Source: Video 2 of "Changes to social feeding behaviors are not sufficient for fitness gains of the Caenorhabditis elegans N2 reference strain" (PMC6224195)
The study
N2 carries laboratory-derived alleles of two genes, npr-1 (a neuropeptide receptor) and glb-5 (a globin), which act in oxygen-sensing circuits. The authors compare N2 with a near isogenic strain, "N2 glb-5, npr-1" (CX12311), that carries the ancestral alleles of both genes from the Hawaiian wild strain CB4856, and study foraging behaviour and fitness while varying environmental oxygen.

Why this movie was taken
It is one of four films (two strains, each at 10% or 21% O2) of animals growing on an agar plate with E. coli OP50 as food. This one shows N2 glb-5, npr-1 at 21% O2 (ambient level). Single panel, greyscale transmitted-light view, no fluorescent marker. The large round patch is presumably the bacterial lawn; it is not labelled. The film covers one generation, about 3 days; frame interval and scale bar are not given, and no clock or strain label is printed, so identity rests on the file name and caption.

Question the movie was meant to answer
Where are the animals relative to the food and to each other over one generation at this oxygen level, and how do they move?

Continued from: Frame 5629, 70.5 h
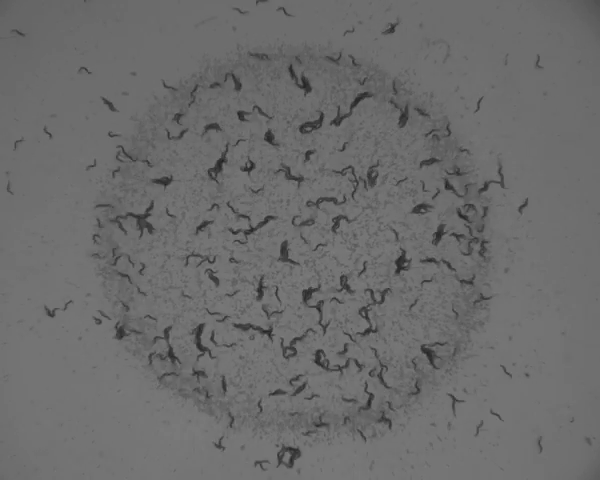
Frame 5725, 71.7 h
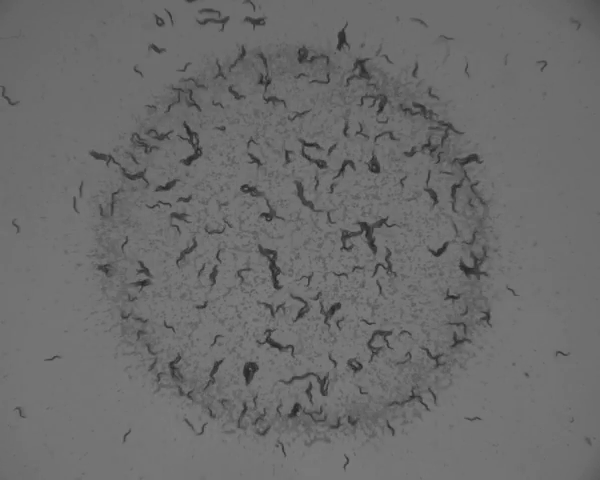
The progeny can still assemble large groups on the depleted centre, but those groups quickly fall apart. Small knots there give way by 71.1 h to one thick cluster trailing a cord, while another long cord forms above it. By 71.3 h the cluster has opened into a looped network and the upper cord has gone; by 71.7 h only scattered bars and a branching knot occupy the area. This qualifies my claim that large groups were giving way to small ones: contact attraction, probably through the ancestral RMG circuit, can still gather worms without a food front, though it does not hold them there long.

Many animals now line the darker border, especially its lower and right sides, probably because the leftover bacteria there offer food and perhaps lower oxygen. The compact ring below the lawn has dispersed by 70.7 h. Roughly two dozen or more worms remain off the food, several near one another beyond the upper edge, so roaming continues, but most of the cohort still stays on the patch.

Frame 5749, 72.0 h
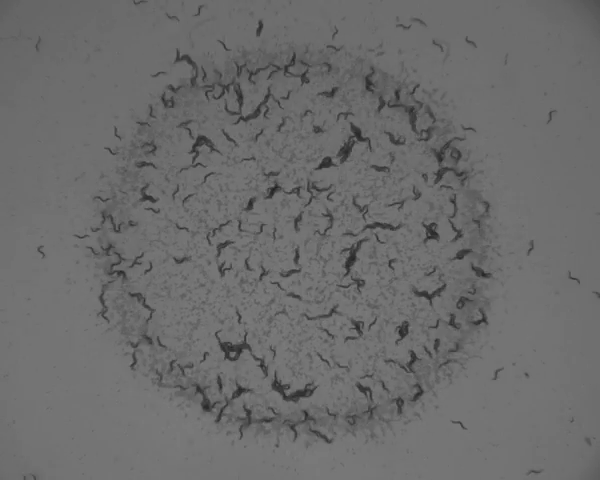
The progeny end the interval still on the nearly spent lawn, gathering and dispersing within minutes. On the right of centre, the branching knot loosens into a network, a looped group lies near there by 71.8 h, and by 72.0 h only separate bars and single worms remain, while a new knot and a curved cord have formed toward the lower border. Contact attraction through the ancestral RMG circuit probably still draws worms together, but continued roaming at 21% O2 and perhaps hunger soon pull them apart.

The animals beyond the upper edge briefly join into a cord on bare agar at 71.8 h. By 72.0 h it is gone and a group lies on the adjoining border, so some may have returned to food. Grouping there again shows that thick bacteria are not required.

About twenty worms remain off the lawn, no sign of mass departure, and many line the darker border. Further depletion is not visible in this short time.

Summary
The ancestral *npr-1* and *glb-5* alleles probably leave the URX–RMG oxygen circuit responsive at 21% O2, favouring roaming, the thick, respiring lawn border and contact between animals. About four founders, probably L4s or young adults since they hardly grew, patrolled that border for the first 34 h, mostly singly, with brief pairings and increasingly frequent inward and off-food trips. Their progeny appeared from about 36 to 37 h and lined the rim by 43 h. As they grew they thinned the border; by 52 h they occupied a pale ring and clumped. Groups then formed and dissolved within minutes, though some sites stayed occupied for an hour, while the food edge crept inward at about 1 to 4% of the lawn's radius per hour. From 57.6 h more worms foraged inside the core. After about 61.5 h the edge retreated at roughly 8% per hour, and the last dense core was gone by about 68 h. By 70.5 h the worms had spread across the patch, at least two dozen were off it, and probable eggs and hatchlings of a further generation dotted the agar. Large groups still formed briefly, and most animals remained on the lawn at 72 h. Oxygen was not measured in the lawn, so local gradients are inferred.

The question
The movie answers clearly where the animals were. The founders kept to the border (about nine in ten positions up to 25 h). The progeny lined it by 43 h, occupied the depleted ring and its inner food edge (56.7, 61.5 h), then covered the spent lawn, with some on its darker rim (72.0 h). Founders were mostly solitary; progeny mixed single worms with shifting cords, knots and rings. Movement is answered only partly: changed positions, tracks and rapid regrouping show roaming, but sampling is too sparse for speed or individual paths. The companion films supply the missing comparison. In the same strain at 10% O2, and in N2 at either oxygen level, the progeny scatter singly over the lawn, do not strip a ring inward from the border, and form almost no clumps until late, when some crowding appears on spent food. Border feeding and clumping thus need both the ancestral alleles and 21% O2 here, with one plate shown per condition.

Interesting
First, clumping appeared in the crowded progeny but not among four founders, yet crowding is not enough. From about 52 h roughly 40 to 50% of the worm area here lay in multi-worm bodies, against a few per cent at similar crowding in the same strain at 10% O2 and in N2 at 21%. A density threshold may still apply within the responsive circuit. I am fairly confident; seeding different numbers of same-age worms at several O2 levels would test it.

Second, worms grouped away from thick food, in a cord at the outer edge (56.7 h), a ring below the lawn (70.5 h) and a cord on bare agar (71.8 h). Attraction between animals may therefore work without a food edge. I am fairly sure of the grouping, less of the cause; tracking worms on uniform thin lawns while stepping O2 would test it.

Third, the lawn's profile reversed: the border was grazed first, yet ended darker than the centre. The border stopped losing density by about 60 h, at roughly a third of its starting value, while the centre was then cleared almost to bare agar. So worms probably abandoned the border before finishing it rather than bacteria regrowing there, perhaps because the thicker inner edge was the better source of food and low oxygen. Eggs or bacteria carried by worms could add to the band. My confidence is moderate; fluorescent OP50 and higher magnification would separate these.

